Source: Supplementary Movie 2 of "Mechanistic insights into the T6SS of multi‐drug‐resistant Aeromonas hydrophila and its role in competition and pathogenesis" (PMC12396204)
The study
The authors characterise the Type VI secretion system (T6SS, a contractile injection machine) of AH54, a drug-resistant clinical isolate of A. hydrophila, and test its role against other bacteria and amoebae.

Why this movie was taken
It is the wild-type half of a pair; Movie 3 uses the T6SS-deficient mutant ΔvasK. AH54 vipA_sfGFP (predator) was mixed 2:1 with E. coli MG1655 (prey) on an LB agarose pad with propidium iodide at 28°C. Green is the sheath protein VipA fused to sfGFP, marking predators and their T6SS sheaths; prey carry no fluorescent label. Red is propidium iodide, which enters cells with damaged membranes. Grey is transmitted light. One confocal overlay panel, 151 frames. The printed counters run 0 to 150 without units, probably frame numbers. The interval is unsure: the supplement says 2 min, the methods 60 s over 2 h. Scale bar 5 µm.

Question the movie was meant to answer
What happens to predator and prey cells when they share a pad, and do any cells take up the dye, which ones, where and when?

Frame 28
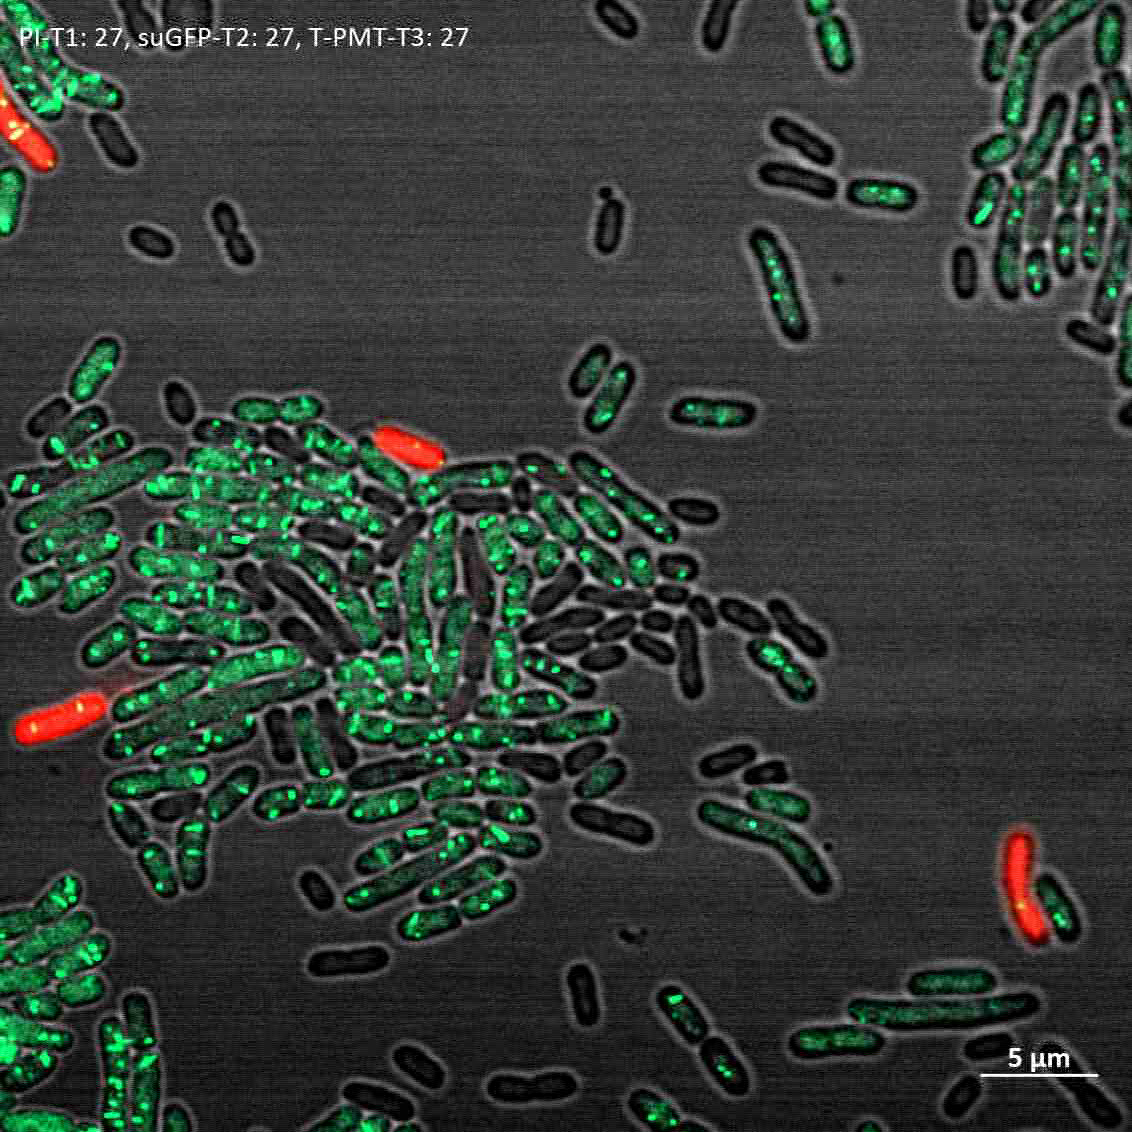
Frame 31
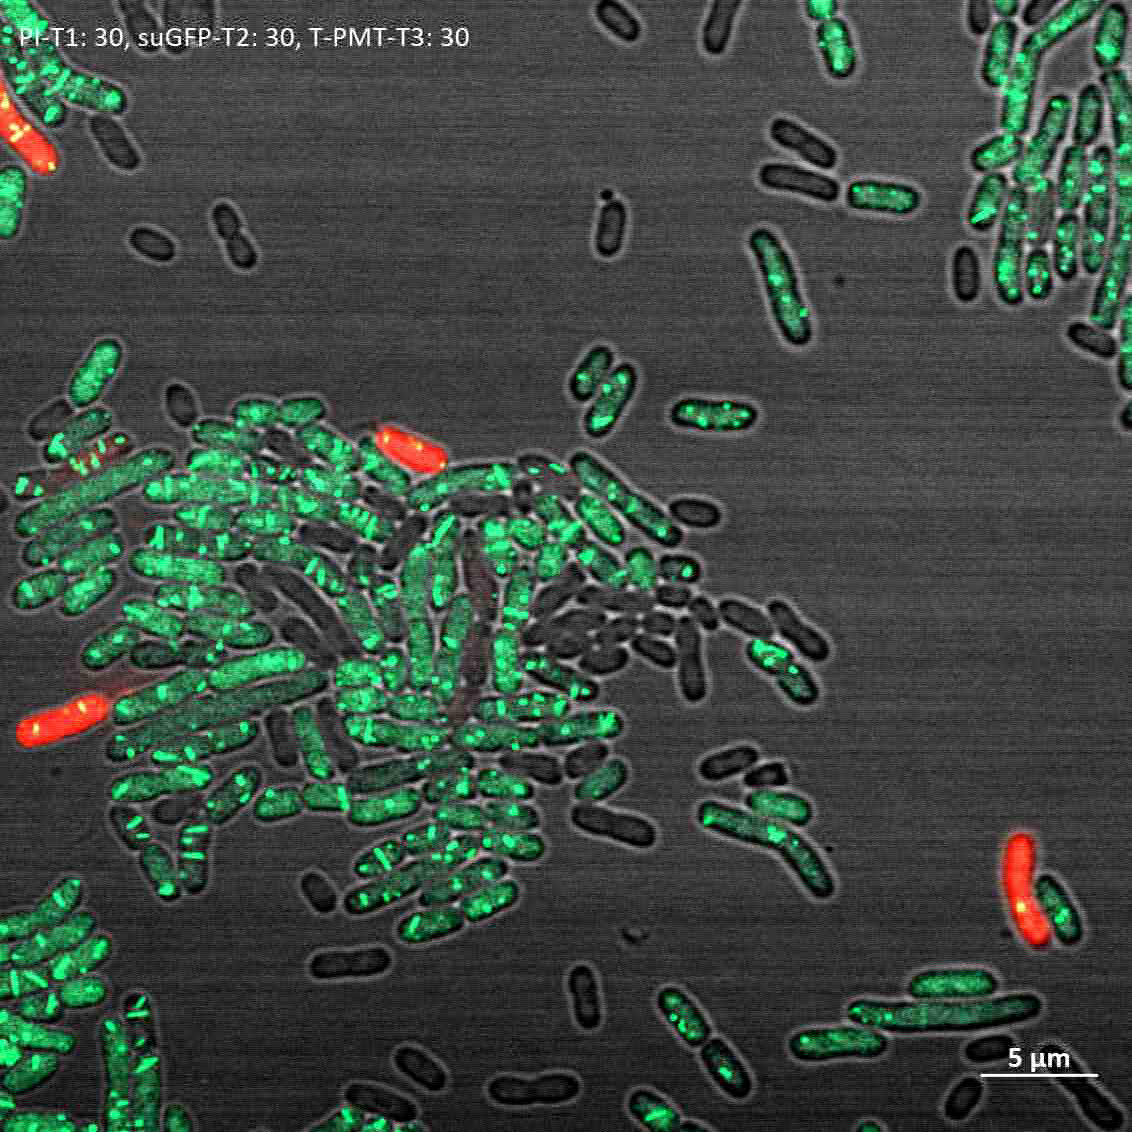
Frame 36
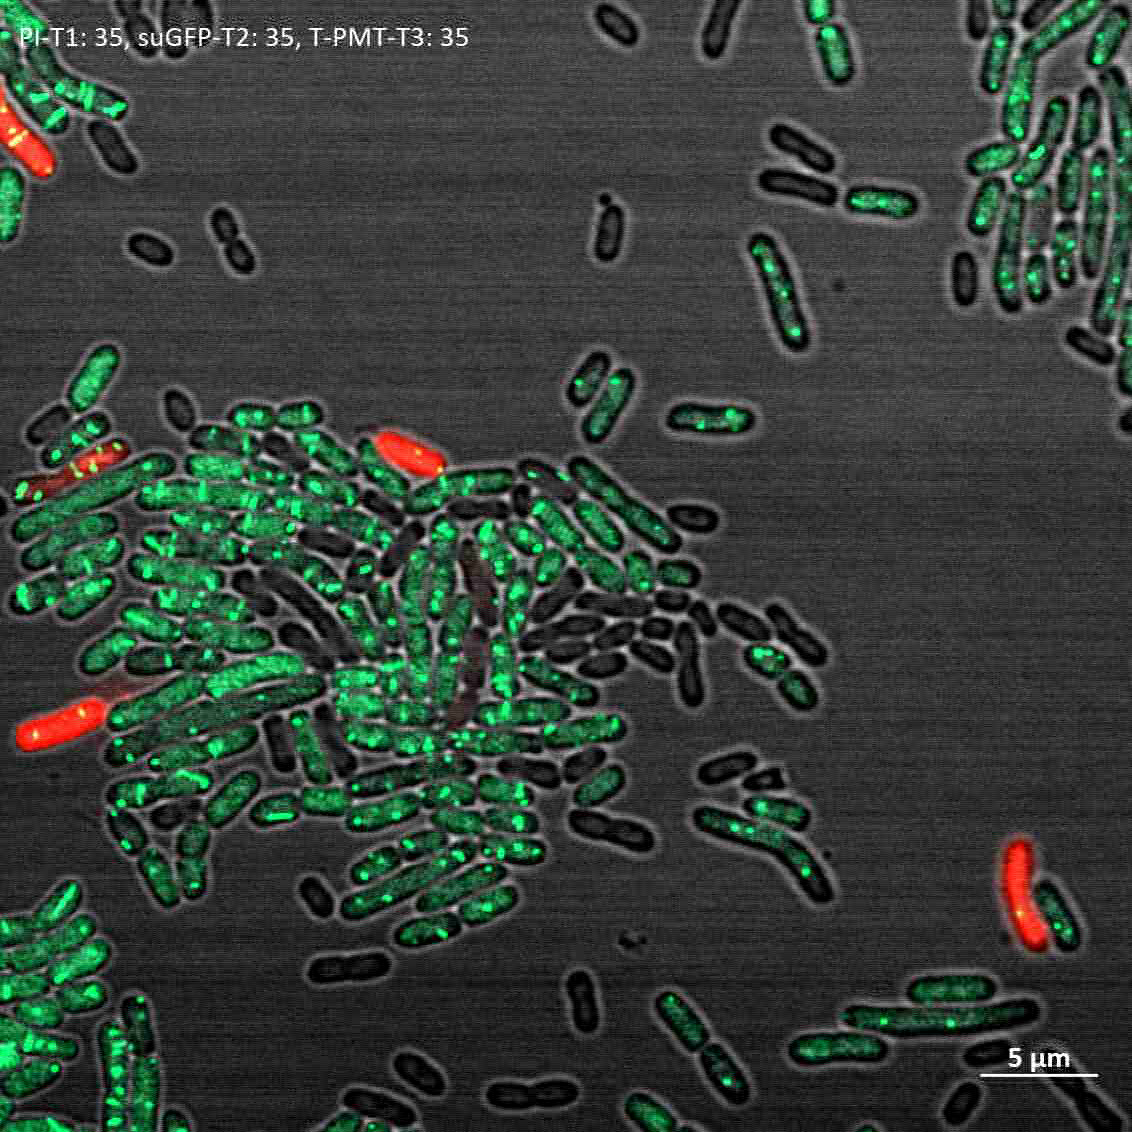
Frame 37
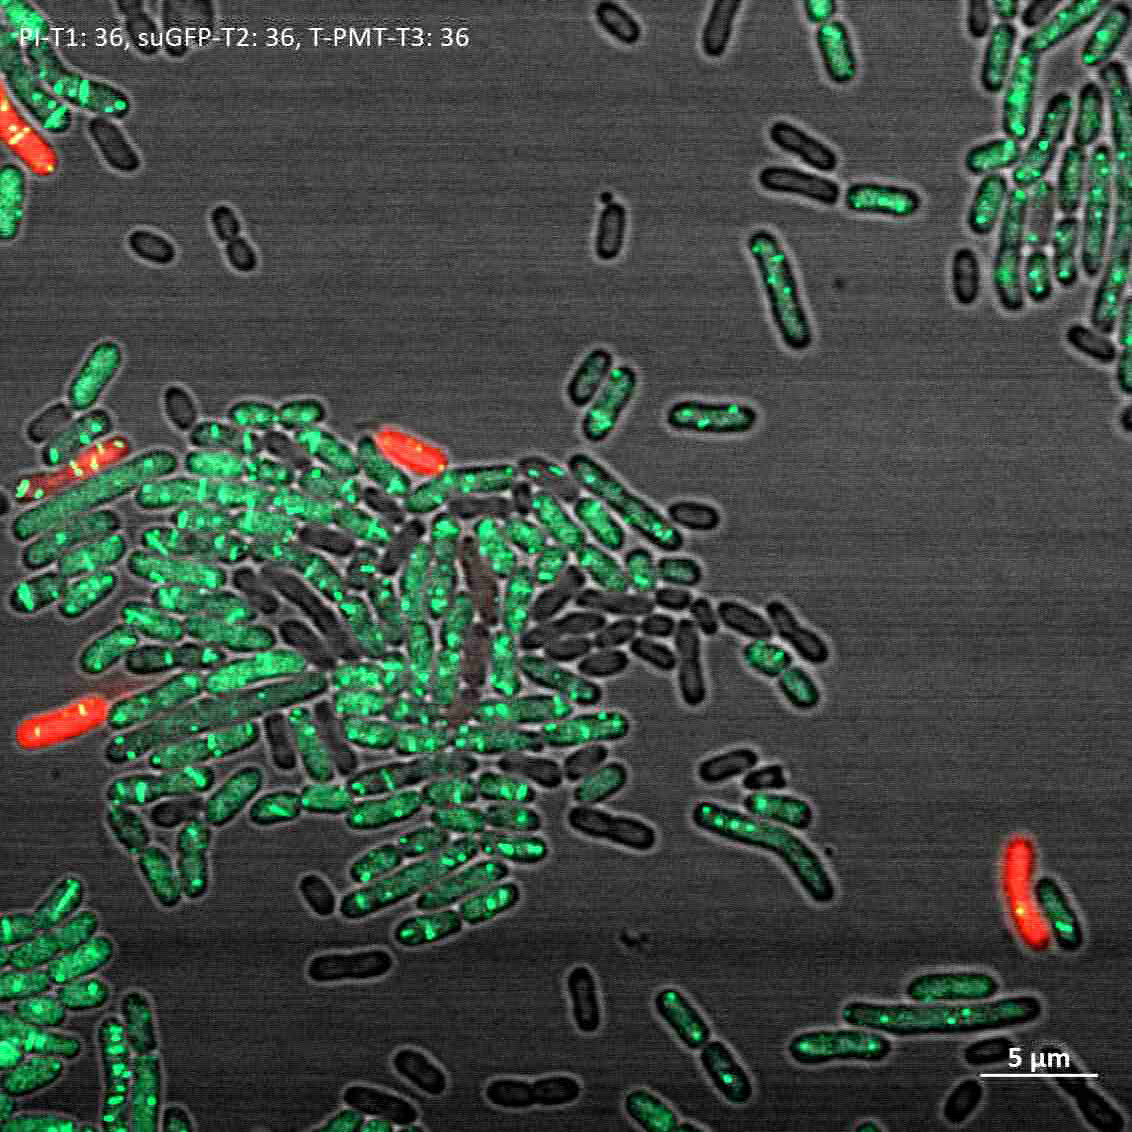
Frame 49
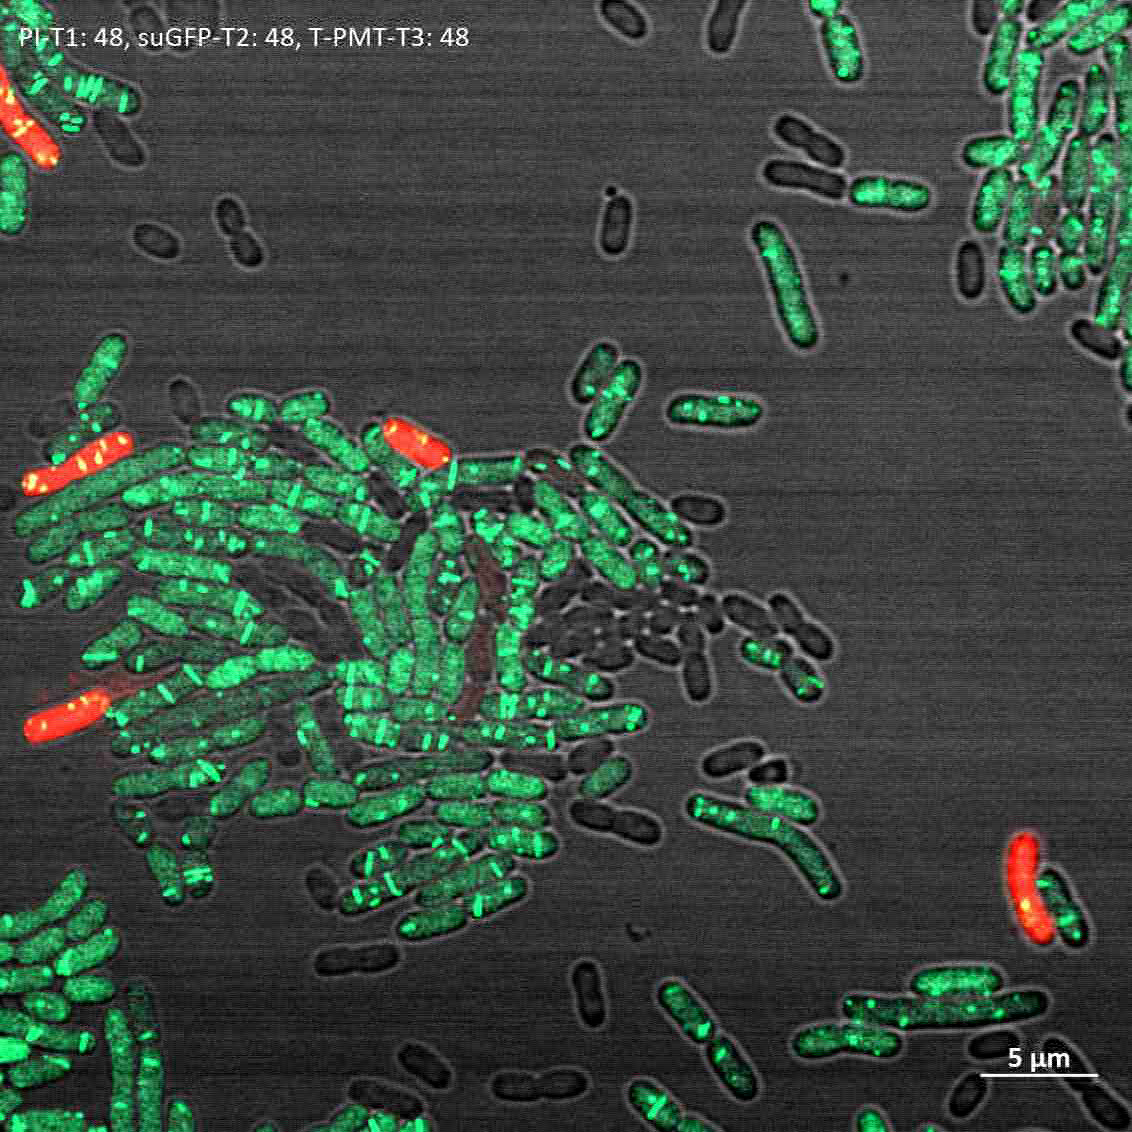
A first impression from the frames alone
Two prey-like cells shrink for tens of time points, then suddenly fill with dye and swell back. Seen: the outside cell shortened from about 2.3 to 1.6 µm, excluded dye until 62, then stained and lengthened to about 2.1 µm. The cell near the top was bent by 79 and compact with a clear gap by about 97, then stained and filled the gap at 133-134. Known: wall-damaging or pore-forming effectors usually cause rounding, swelling or quick depolarisation. Inference: a long collapsed state behind a dye-tight membrane suggests turgor or solute loss through leaks too small for propidium, followed by final rupture. If so, propidium timing lags well behind the lethal hit.

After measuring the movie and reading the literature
Prey cell shrinks long before dye enters
Two of about eight E. coli prey that took up a membrane-damage dye in the main field first pulled in for tens of minutes while keeping the dye out, and at least one then regained its length as the dye entered; the paper already shows and states the shrink-then-stain order for that cell.

The movie asks how E. coli prey die beside A. hydrophila armed with a T6SS. Tests that would settle the mechanism (labelled cytoplasm and envelope, membrane potential, effector mutants) cannot be run on it, and the one available test, a fixed outline left behind the retreating pole, did not come out for it: the faint arc moves with the edge at about 0.5 µm, as an optical fringe would.

The observation itself is real in one measured cell and, by eye, in a second, of about eight prey newly stained in the main field. The outside cell is about 2.4 µm long in frames 8-14, then shortens smoothly to 1.64 µm by frame 63, losing about 30% of its projected area at near-constant width. Shortening begins near frame 15-18, earlier than the reader said, and comes from one pole, which becomes flat. Red is zero through frame 63, then 39, 97 and 126, and the length returns in the same first frame. The grey profile alone also puts the pole back near its old place; the later gain in width may be red blur. The bent cell is compact and dark by frame 98, dye-free at 133 and bright red at 135. Its early shrinkage and its refilling are visual only. A third cell may behave alike. About five other stained prey show no obvious collapse, and two central ones stain slowly from about frames 28-36, so this is one route, not the rule.

The best reading is that the cytoplasm loses water and solutes and pulls back while still excluding propidium, until the membrane fails. The delay is seen; the leak, the T6SS hit and the effector are not. Whole-cell shrinkage is not excluded, and squeezing could explain much of the bent cell. The ΔvasK movie has almost no staining and no collapsed prey in sampled views, but prey length was not tracked there and contrast is poor.

The paper already has the core. It says prey 'began to shrink, followed by the appearance of a red fluorescent signal', and Figure 2B arrows this same outside cell at 0, 30 and 70 min. Those panels match frames 31 and 71 by eye, which implies one minute per frame and a delay near 46-49 minutes. Nearest elsewhere, Ssp6 depolarises cells that still exclude propidium. What is left as new is modest: how long the collapsed state lasts and how abruptly it reverses, in one measured cell.

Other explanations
1) True whole-cell shrinkage (wall included), then swelling on lysis, about 25%. For: no envelope label; the arc follows the edge as a fringe would. Against: only one pole retracts, flat end, return to about the old pole.
2) Tilt, overlap or focus change, about 8%. For: focus and grey level do shift (frames 4-7, 84-92), and tilt was not measured. Against: smooth over 45 frames, the neighbour keeps its shape, dye and recovered length coincide.
3) Squeezing by growing neighbours, about 12%, mainly the bent cell, which lies packed against predators; not excluded there. Against for the outside cell: free space at its retracting pole.
4) Re-swelling only from red bloom in the overlay, about 5%. Against: the grey-only profile also moves back to about 2.1-2.2 µm, though the overlay does not separate channels perfectly.
5) Injury unrelated to T6SS (light, dye, pad). Against: almost no red in ΔvasK. For: several cells were red at frame 1 in wild type and the two fields are not matched.

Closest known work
Nearest: PMC12396204 (source, opened): same cell, same shrink-then-stain order, and Figure 2B shows it larger again when red. Left as new: the measured delay (about 46-49 frames), one-sided retraction, and recovery within the frame when dye enters, in one cell.
PMC6889166 (Ssp6, opened at passages): most depolarised target cells still exclude propidium. Same: membrane failure without propidium entry. Differs: flow cytometry; no volume collapse or time course in the passages read.
PMC13520059 (TseMt, passages) and PMC10281587 (passages): no shrink-then-refill passage found.
Abstracts only, not opened: PMC12169545 (Tse4, depolarisation with K+ efflux), PMC12909789 (Tke5, ion imbalance without considerable membrane damage), PMC9637101 (Tse5), PMC12669606 (Ssp4), PMC7245790 (A. hydrophila Tle1-type effector), PMC4570785 (defensin-2, severe plasmolysis of E. coli by a non-lytic mechanism).

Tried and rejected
Fixed envelope arc as proof of plasmolysis: it follows the edge at about 0.5 µm, so not proof; the control pole there was placed by rough offset. Area of the bent cell across all frames: the mask fragments when focus shifts and merges with a red neighbour from 134. Segmentation in frames 1-7 and 16 failed, frame 38 was partial, and frame 100 merged with a neighbour; these were not used. A full-array script ran out of memory. Collapse as the general route: rejected, about five of eight stained prey show none obvious.

